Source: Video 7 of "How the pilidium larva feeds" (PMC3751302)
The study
The authors use high-speed video of lab-reared pilidium larvae of the nemertean worm Micrura alaskensis, held in place, to work out how they feed on small swimming algae (usually the cryptomonad Rhodomonas). The larva is hat-shaped. Two lateral lappets flank a space called the vestibule, which leads to a buccal funnel and then the stomach. A primary ciliated band runs along the lappet margins, and a separate inner ciliated band lies inside each lappet.

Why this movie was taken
It is part of the description of the lappets' ciliated bands in a feeding larva. Single panel, greyscale transmitted light (apparently DIC, the paper's method for higher-power recordings); no fluorescent marker, no experimental treatment stated. One focal plane, so parts may go out of focus. Recorded at 500 frames per second, played at 30 (about 16x slow motion); the file contains repeated frames. No clock; total real duration is not stated. Scale bar 50 µm. Larval age and exact view are not stated for this clip.

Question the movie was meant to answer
What do the lappets and the cilia along and inside them do while the larva feeds, where, and when?

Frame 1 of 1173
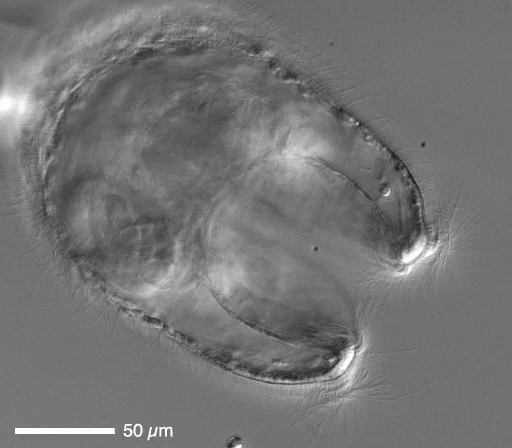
This pilidium is a suspension feeder, and its lappets are both the pump and the walls of the feeding chamber. Each lappet is a double-walled flap, with outer and inner epithelia enclosing a clear, fluid-filled space crossed by fine strands, probably muscle or mesenchyme. Between the flaps lies the vestibule, which leads inward to the buccal funnel and stomach. The rounded, ringed structure deep in the body is probably gut, perhaps the thick-walled stomach, though that is uncertain in this focal plane.

The primary band sits on the lappet margins, where thickened epithelium is cut in section and long cilia fan into the surrounding water. In this species it beats toward the vestibule and drives the main current, whereas the inner band of each lappet beats the opposite way during prey capture (PMC5655816). Dark streaks running back along the inner face from both margins are probably inner-band cilia lying folded. Shorter, sparser cilia cover the outer body. At 500 frames per second, the recording can ask how each band behaves and whether the lappets move when prey arrives.

At this moment the vestibule is open, with the thickened margins roughly 50 µm apart. A particle about 3 µm across lies over the vestibule, smaller than a typical *Rhodomonas* cell, and no capture is evident. One still frame cannot show beat direction or flow.

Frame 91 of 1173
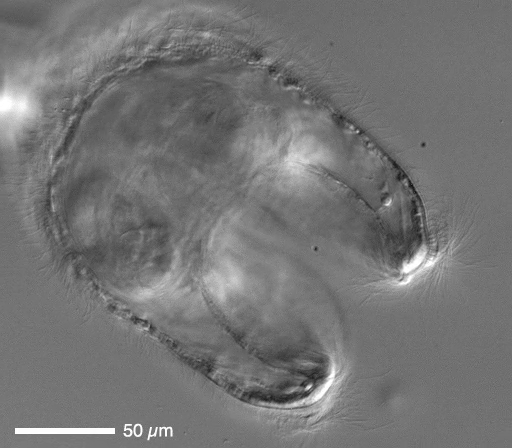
The larva has swung one lappet sharply outward, the first large movement it makes. That lappet, the lower one, held its posture until just after frame 81, apart from a slow lean of the whole body. Its margin then moved about 15 µm away, widening the vestibule's opening from roughly 50 to 60 µm. The opposite lappet barely shifted. The moving lappet's outer wall has become slightly concave, so muscle contraction is more likely than ciliary thrust.

Beforehand, a rounded cell about 8 µm across, plausibly an alga, sped up along the outside of this lappet from about 0.3 to nearly 0.9 mm/s, fitting the primary band's current. It then almost stopped in the image, about 25 µm from the margin and near the visible ciliary tips, while blurring out of the focal plane. The lappet opened some 30 ms later, if frames are unrepeated. The timing suggests, without proving, that the prey triggered the swing, perhaps through ciliary contact; opening would draw water inward.

Until the swing the cilia at the inner edge of both margins barely moved, while the outer fans kept beating. One thin, straight cilium on the lower margin also held still, as expected of the non-beating cilia the authors describe in the primary band. The dot over the vestibule stays fixed and is probably debris.

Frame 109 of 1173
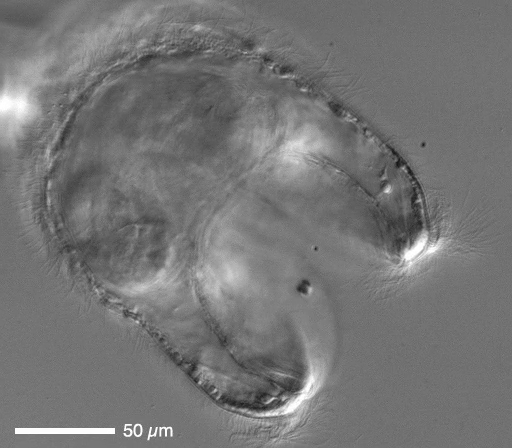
The larva's widening vestibule now receives the suspected alga, the key step from encounter toward capture. The lower lappet keeps swinging outward, its margin moving a further 10 µm or so and its outer wall growing more concave. The opposite lappet shifts outward about 6 µm too, so the gap reaches roughly 75 µm. This continued bending still fits muscle contraction.

The cell, nearly at rest when the swing began, is pulled over the curved, out-of-focus lappet edge and inward between the lappets, covering nearly 60 µm. It sharpens as it goes, so it is probably entering the vestibule at the focal plane rather than passing over it. If frames are unrepeated it peaks a little above 2 mm/s. *Rhodomonas* swims far more slowly, so water is carrying it, probably suction from the expanding vestibule added to the ciliary current.

As the cell enters, cilia at the inner edge of the opposite, upper margin leave their resting posture and start sweeping from the vestibule outward. They are probably that lappet's inner band; this band beats outward during prey capture in this species (PMC5655816). On the entry side the matching cilia still lie along the inner face. The lappet moved before the cell entered, which supports detection at or outside the margin. The cell has not yet reached the buccal funnel.

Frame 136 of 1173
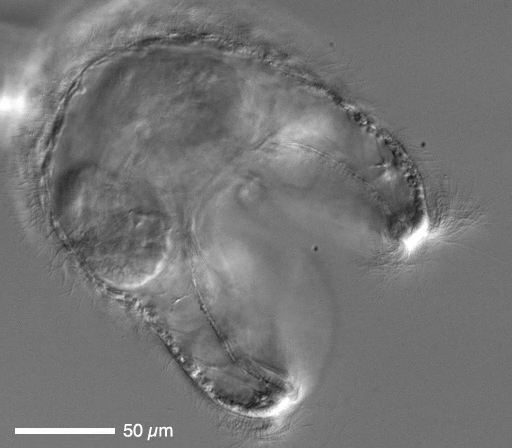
The larva is drawing the suspected alga deep into the vestibule while still enlarging the chamber around it. The cell moves nearly 50 µm toward the vestibule's inner end, where the lappet walls converge and the buccal funnel probably begins. If frames are unrepeated, it slows quickly from nearly 2 to about 0.7 mm/s, then keeps a fairly steady pace. It also blurs into a pale ring, so it is leaving the focal plane, and entry into the funnel cannot be confirmed.

Both lappets spread further, the upper margin by about 6 µm and the lower by about 8 µm, which widens the gap to roughly 85 µm. The rounded gut-like structure comes into sharper focus, so the body is probably deforming or tilting as the muscles pull.

The cell slows as the lappets slow, which fits weakening suction, with cilia in the vestibule or funnel probably sustaining its inward travel; they are not resolved along its path.

The probable inner band of the upper lappet now stands out from its margin and sweeps outward again and again, while that of the lower lappet, where the cell came in, stays folded against its wall. The authors' companion recordings show the same pattern, with the inner band raised opposite the entry point and flat beside it. Outward beating might hinder prey from escaping, though this movie does not test that.

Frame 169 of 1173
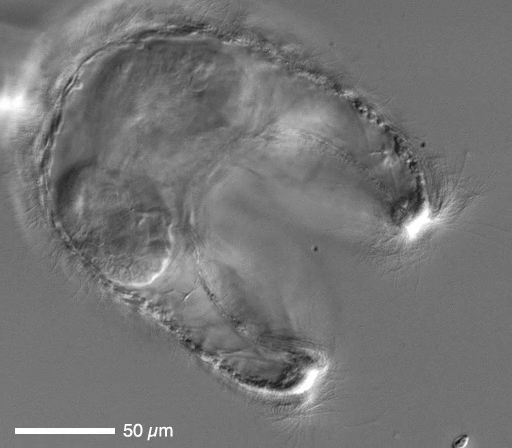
The larva has stopped enlarging its vestibule and is bringing the lower lappet back. That lappet's margin moves steadily inward by about 15 µm, narrowing the gap from roughly 85 to 75 µm. Its outer wall straightens as the indentation beside the rounded gut-like structure fills out. This return is slower than the opening swing, so it probably reflects muscle relaxation with recoil of the fluid-filled body, though a slow inward contraction would look similar. The upper lappet and dome shift outward about 5 µm together, which fits body fluid redistributing.

The suspected alga's pale ring fades near the vestibule's inner end early in the interval, while the return is just beginning. It may have passed into the buccal funnel or only left the focal plane; ingestion remains unproven.

The two lappets' inner cilia still differ. Those of the upper margin stay raised and keep sweeping outward, whereas most of those on the lower lappet remain as dark streaks along its inner wall. Beating has therefore started on the side opposite the prey's path and has not yet spread to the entry side. A second algal-sized cell, about 8 µm long, appears well outside, too far away to implicate in this movement.

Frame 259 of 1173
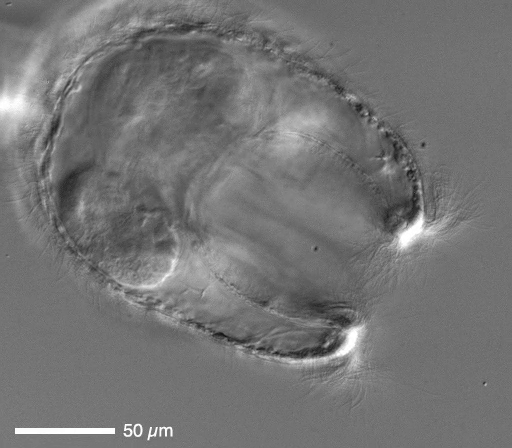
The larva is closing its vestibule back toward the pre-capture posture. The lower lappet's margin travels about 22 µm, the upper one's only about 5 µm, and the gap between them falls from roughly 75 to 50 µm. The lower lappet moves fastest at first and then slows, while its outer wall becomes smoothly convex. That slowing supports muscle relaxation with recoil of the fluid-filled body, although a contraction that is ending remains possible. The whole return takes about twice as long as the opening, so it should push water out more gently than the opening drew it in, reducing the chance of expelling food.

The upper lappet's inner cilia reach farther across the narrowing opening as they go on sweeping outward. The lower lappet's still form dark, arched streaks along its inner face, with only a few strands rising from it. The asymmetry begun during the capture thus outlasts the swing. The raised cilia might help retain prey, but no cell is seen meeting them.

The first alga does not come back into view, which is compatible with ingestion but does not show it. The second alga leaves at about 0.2 mm/s, slow enough to be its own swimming, and the lappets do not reopen.

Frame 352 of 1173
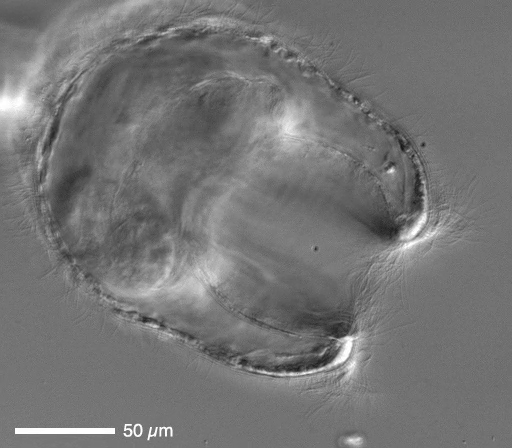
The larva now raises and beats the inner cilia of both lappets, completing a change that began on the side opposite the prey. Early in the interval the folded streaks inside the lower lappet thin out, and cilia rise from its inner edge and sweep from the vestibule toward open water, as the upper lappet's already do. Together they form a loose, moving curtain across the mouth. This fits the known outward beat of the inner bands, opposite to the primary band's (PMC5655816). The delay on the entry side suggests local control of each band.

The lappets themselves move little. The lower margin rests, then drifts about 5 µm outward as a shallow hollow forms in its outer wall, perhaps from slight muscle tone, and the gap stays near 50 µm.

A third algal-sized cell passes along the outside of this lappet, speeding up from about 0.2 to nearly 0.5 mm/s. Such acceleration beside the margin fits the primary band's current. It stays about 25 µm from the lappet wall and roughly 40 µm from the margin, just beyond the visible outer cilia, so contact is unlikely.

The gut-like structure blurs while a curved fold near the dome sharpens, which suggests tilting or internal deformation, not the arrival of food.

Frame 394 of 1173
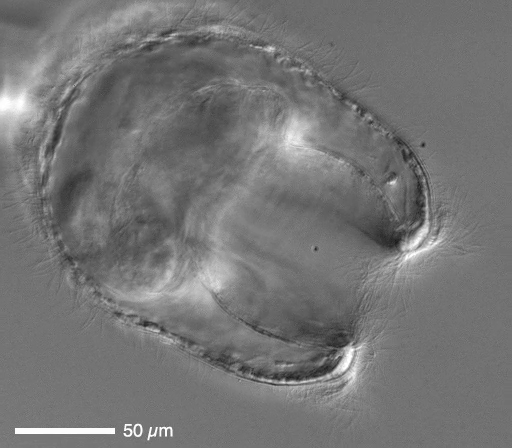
The larva keeps both inner bands beating while its lappets stay half open, and it makes no capture swing. Cilia from the inner edge of each margin sweep repeatedly from the vestibule outward, and the outer fans of the primary band beat at the same time. The two bands thus work together between swings, probably pushing water in opposite directions at the margin, though no particle here reveals the net flow.

The lower margin moves outward only about 4 µm, and the upper margin follows in the same direction by a similar amount, so the gap barely changes. The dome side also shifts inward, so much of this is slow rocking or bending of the held body. The shallow hollow in the lower lappet's outer wall persists, compatible with slight muscle tone.

The third alga slows slightly, to roughly 0.3–0.4 mm/s, and leaves view without turning toward the margin. The larva does not respond to it with a large lappet movement, as might be expected if a swing requires prey near or touching the marginal cilia.

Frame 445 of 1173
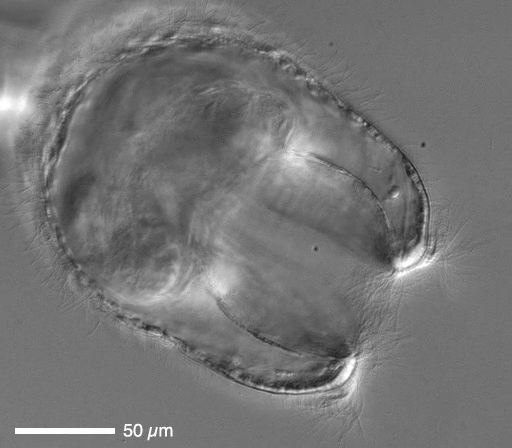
The larva keeps its vestibule open at a resting width while the whole hood leans, and no capture swing follows. The upper margin moves about 8 µm toward the opposite lappet and the lower margin shifts about 5 µm the same way, so the gap narrows only slightly, to roughly 50 µm. The drift is gradual and involves the upper lappet's outer wall and the dome, so body bending or pivoting on the holder is more likely than either lappet acting alone. The hollow in the lower lappet's outer wall deepens slightly, which suggests that some muscle tension persists there.

With no alga near the margins, the larva goes on beating both sets of marginal cilia. Inner-band cilia of the two lappets overlap across the opening and keep sweeping outward, while the primary band's fans beat on the outside. The inner bands' activity has therefore long outlasted the lappet movement that accompanied its start. It may hold back prey still being handled in the funnel, though that is a guess because the first alga is out of view. Faint streaks along the upper lappet's inner face may be more inner-band cilia or muscle strands.

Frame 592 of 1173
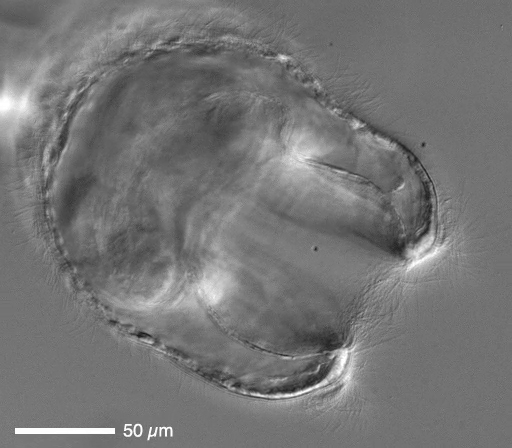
The larva now reshapes mainly its upper lappet, so the two lappets can bend separately. Little moves at first; then a hollow forms in that lappet's outer wall near its base and deepens, while the inner wall loses its arch and becomes nearly straight with a slight kink. Its margin then swings about 9 µm up and outward. The lower margin shifts about 4 µm, and the gap reopens from roughly 50 to 55 µm. The lower lappet hollowed in the same way during the capture swing, so local muscle contraction is likely. A small body in the upper lappet's cavity becomes elongated near the kink; it may be a muscle or mesenchyme cell pulling the wall, or being stretched by it.

This is not a capture swing: the change is slow and small, with no alga visible near the margins. It is probably spontaneous postural adjustment, although out-of-focus prey cannot be excluded. The inner cilia of both margins keep sweeping outward across the gap, so their beating continues whether or not the lappet that bears them is bending.

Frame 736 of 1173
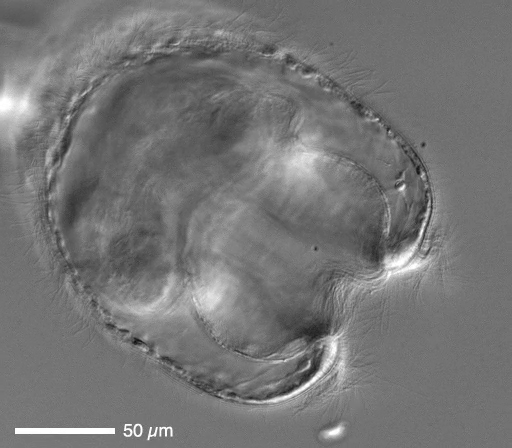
The larva stops beating its inner bands and leaves their cilia standing across the mouth. Strokes die out at about frame 650 on the upper margin and about frame 700 on the lower. After that the cilia settle into a nearly still curtain from both lappets, bowed into the vestibule, while the outer fans of the primary band go on beating. The inner bands can thus be arrested separately, with cilia raised. The bowing could reflect their arrested shape or the primary band's inflow pressing on them; a curtain like this could help retain prey.

Meanwhile the upper lappet relaxes first: its outer hollow fills and its kinked inner wall arches again as the margin returns about 10 µm. Only afterwards does the lower margin move inward, by about 8 µm, and the mouth narrows to roughly 40–45 µm. The small body in the upper lappet rounds up, as expected of a mesenchymal or muscle cell when tension eases.

A fourth algal-sized cell enters late outside the lower lappet, accelerating from about 0.2 to 0.4 mm/s as it nears the margin, which fits the primary band's current. The mouth had already narrowed, so this cell probably did not cause it. It is about 40 µm from the margin's tip, closer to the outer wall, and no capture swing has begun.

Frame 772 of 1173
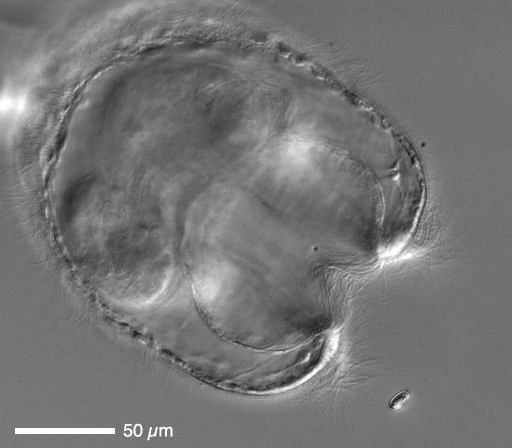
The larva keeps its mouth almost closed by still, raised cilia while a fourth alga sweeps round the outside of the lower lappet, and it makes no capture swing. The alga covers about 30 µm at just over 0.4 mm/s, or faster if frames repeat. Its path curves slightly toward the level of the opening, yet it stays about 35–40 µm from the lower margin, beyond the visible ciliary tips. Cell and flow probably both contribute to this motion. Now in sharp focus, it is an oval cell about 10 µm long, a plausible *Rhodomonas*.

The gap stays near 40–45 µm. The upper margin drifts about 5 µm toward the dome and the lower lappet's outer wall lifts about 5 µm, so the hood is mostly leaning together.

Long cilia from the inner edges of the two margins still meet in an inward-pointing curtain that changes shape only slowly, without the earlier outward strokes. The primary band's outer fans keep beating, so only the inner set is arrested. Because the bow persists with the lappets nearly still, lappet motion alone is unlikely to cause it; arrested ciliary posture or inflow remain likelier.

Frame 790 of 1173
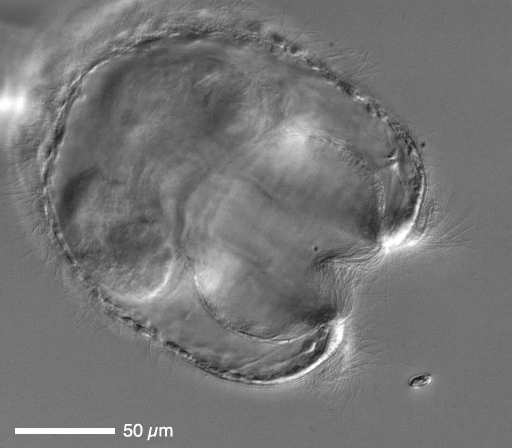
The larva still does not launch a capture swing as the fourth alga rounds the lower lappet, so passage at this distance seems insufficient to trigger one. The alga moves about 13 µm, slightly under 0.4 mm/s if frames are unrepeated, and its distance from the lower margin grows slightly, to just over 40 µm, still beyond the visible ciliary tips. The first alga came to within about 25 µm in the image before the swing. The fourth cell's long axis turns by about 25° and no longer aligns with its travel, suggesting that flow is carrying or rotating it, although active turning is possible.

Both lappet margins shift about 5 µm in the same direction, leaving the gap near 40 µm, so the hood continues to lean as a unit. The small body in the upper lappet becomes more star-shaped, perhaps from slight tension in its strands, though a change of focus could contribute.

The inner cilia hold their inward-pointing curtain with little change. Its deepest point hardly moves while the margins shift, so the raised, non-beating cilia bend slowly rather than striking.

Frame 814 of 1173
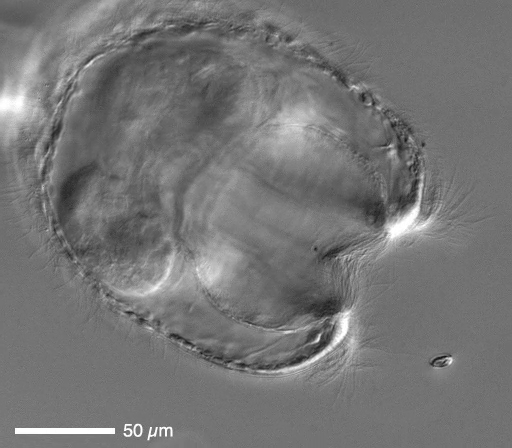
The fourth alga is escaping past the larva, which keeps its mouth screened and makes no capture swing. The cell moves about 12 µm, but it slows from roughly 0.3 to 0.2 mm/s if frames are unrepeated, and its distance from the lower margin grows to about 45 µm. It now lies in front of the opening, yet it continues across rather than turning inward. Any inflow is therefore too weak at this distance to redirect it. The slowing fits a cell leaving the current around the lappet, although its own swimming may contribute.

The hood keeps leaning as one, with the upper margin shifting about 6 µm and the lower about 3 µm, so the gap stays near 40–45 µm. The upper lappet's outer wall flattens slightly while the strands of its small inner body remain extended, possibly mild muscle tension.

The curtain of inner cilia still spans the mouth and points inward without beating. Its deepest part lags behind the moving margins, so the cilia probably bend passively or adjust slowly as their bases shift. On the lower margin a thin, straight cilium stands out toward the open water at a fixed angle, unlike the beating outer fan beside it.

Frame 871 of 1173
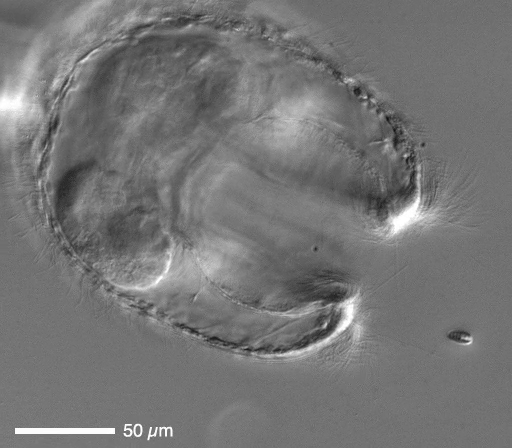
The larva parts the ciliary curtain by folding its inner cilia back against the lappets, without opening the lappets. The gap changes by only a few micrometres, staying near 40 µm, as the lower lappet's outer wall lifts 8 µm. The lower margin's inner cilia fold first, at about frame 820, arching down along the inner face as dark streaks like those seen before the capture. Those of the upper margin follow some 20 frames later, retreating into short, blurred tufts. By about frame 850 the mouth is clear. The cilia themselves are the ones that moved, and a focal shift alone would not produce this order. Both inner bands have thus returned to their folded resting posture, and the curtain is not a fixed screen.

A thin, straight projection about 25 µm long remains standing from the lower margin, hardly moving. It may be a stiff, possibly sensory cilium, for such non-beating cilia are described in the primary band of these larvae.

The alga slows from about 0.2 to below 0.1 mm/s if frames are unrepeated, and turns by roughly 35° nearly 50 µm from the lower margin. That fits weak flow plus swimming. No capture follows, so parting the cilia alone does not draw it in.

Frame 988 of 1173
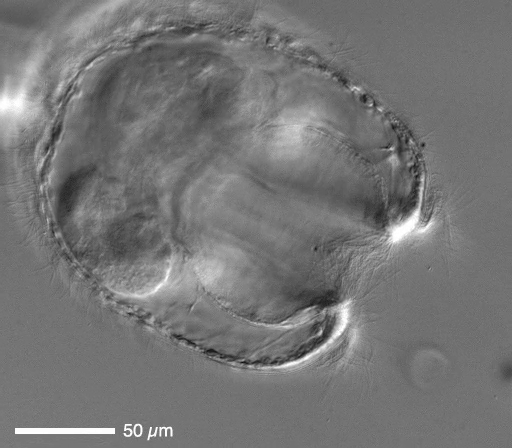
The larva raises its inner cilia again and re-forms the curtain. From about frame 893, straight cilia rise from the lower margin's inner edge and bridge the opening within about 20–30 ms, if frames are unrepeated. The upper margin's inner cilia follow from about frame 925, and by about frame 960 a curtain bowed into the vestibule spans the mouth. As it forms, the folded bundle inside the lower lappet shrinks, so the same cilia are swinging out. They then hold nearly still and do not resume repeated outward strokes. Raising this band is therefore separable from beating it and needs no visible capture. The gap stays near 40 µm although the lower lappet first lifts and then sinks, each by about 6 µm.

The thin, straight projection keeps its fixed angle among the newcomers, supporting a separate, non-beating cilium.

The fourth alga turns and leaves at about 0.1–0.2 mm/s, probably swimming free. An out-of-focus body, plausibly another alga, passes outside the lower lappet, accelerates from roughly 0.25 to 0.65 mm/s beside the margin and slows again past it. This fits a current driven by the primary band and strongest close to it. The body is not drawn in, and no capture swing follows.

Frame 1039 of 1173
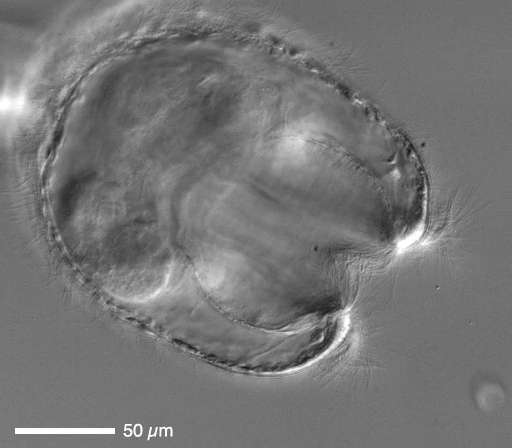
The larva keeps its mouth curtained by raised inner cilia and makes no capture swing; its posture changes only through slow leaning. The upper margin moves about 6 µm and the lower about 3 µm in roughly the same direction, leaving the gap near 40 µm.

Within the curtain, the inner cilia settle into two clearer sets. Those of the lower margin rise as a steep, parallel bundle, while those of the upper margin reach inward to meet them, forming an inward-pointing angle. They drift slowly rather than strike, so the band is raised but not beating. The straight cilia that crossed the gap directly become less distinct. Outside, the primary band's fans continue to beat, and late on the cilia against the upper lappet's outer face spread widely. The inner and outer sets are therefore in different states at the same margin.

The out-of-focus alga moves away at a steady 0.25–0.3 mm/s if frames are unrepeated, slower than near the margin, fitting a current strongest beside the band. A speck about 1 µm across, roughly 30 µm in front of the mouth, drifts across it at about 0.1 mm/s, not inward. Flow there is probably weak, although one particle cannot map it.

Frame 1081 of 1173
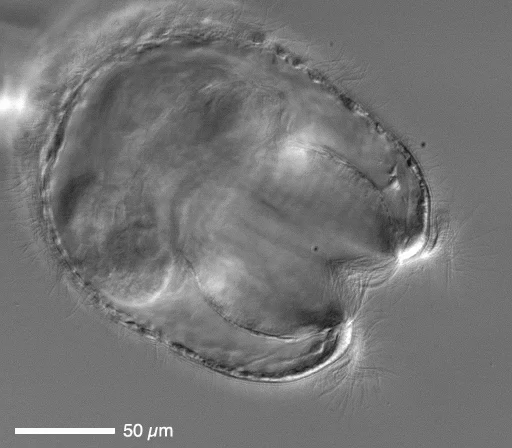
The larva holds its mouth at resting width and makes no capture swing, but its upper lappet reshapes slightly while the hood leans. Both margins shift about 5 µm in nearly the same direction, so the gap stays near 40 µm. Meanwhile the upper lappet's outer wall flattens and its inner wall loses some of its arch, bringing that wall close to the small star-shaped body in the cavity. A similar sequence began the earlier slow hollowing of this lappet, so mild muscle contraction is possible, although tilting of the body could also produce it.

The curtain of inner cilia keeps its inward-pointing angle and moves with the margins, still without repeated strokes. Within it, some upper-margin cilia slowly come to bow toward the open water. The outer cilia, by contrast, keep beating: those of the upper margin fold back along the lappet and those of the lower margin splay into a fan. The primary band thus goes on pumping while the inner bands hold a posture. The out-of-focus alga leaves view, and the nearby speck still drifts across the mouth at about 0.1 mm/s, showing no inflow there.

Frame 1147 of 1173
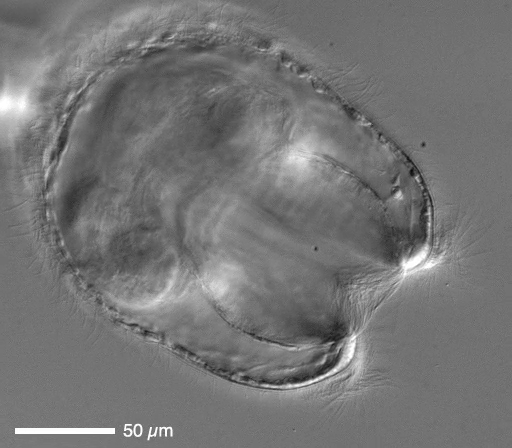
The larva keeps its vestibule at resting width and makes no capture swing, while some of its raised inner cilia stretch straight across the mouth. The upper margin shifts about 5 µm and the lower about 6–8 µm in roughly the same direction. The gap stays near 40 µm, and the dome side moves too, so slow leaning of the whole body explains most of the change. The upper lappet develops no deeper hollow or kink, so muscle contraction there looks less likely than tilting.

Late in the interval, cilia at the lower margin align into a taut-looking strand that reaches the upper margin, while the inward-pointing curtain persists behind it. The realignment is gradual, with none of the repeated outward strokes seen after the capture, so the inner bands remain raised and nearly arrested. Cilia at different positions along a margin can therefore hold different postures together. The upper margin's outer cilia unfold from the lappet into a fan, whereas the lower margin's fan sweeps back; these outer cilia are still beating. Continued primary-band beating without a nearby alga fits routine pumping, but flow remains unmeasured.

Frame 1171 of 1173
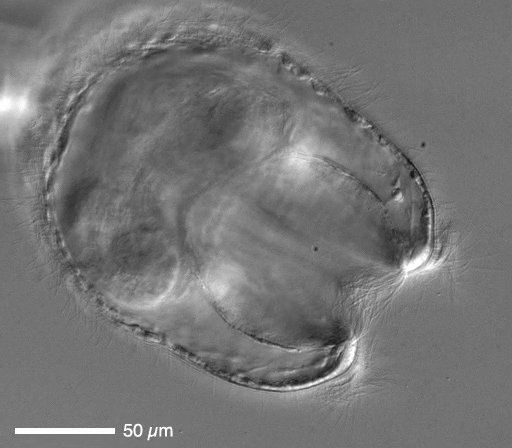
The larva ends the recording at rest, with its lappets almost motionless, its primary band beating and its inner cilia still raised across the mouth. Both margins stay within about 1 µm of their earlier positions and the gap remains near 40 µm, so the small changes in the curtain come from the cilia themselves.

The straight strand that joined the margins loosens over roughly 50 ms if frames are unrepeated. It first separates into several filaments, which then bow slightly toward the vestibule and merge with the wavy curtain behind. That supports a passing alignment of neighbouring cilia rather than a fixed tether. This is a slow shift and not a return to beating. The upper margin's outer fan meanwhile draws in and curves along the lappet, while the lower margin's outer cilia stay largely swept back, both as part of continued outer beating.

No alga is near the mouth and no capture swing follows. Across this movie the only large opening occurred with an alga close to a margin, and only then did the inner bands beat repeatedly. Both are compatible with prey triggering them, but one case cannot prove it.

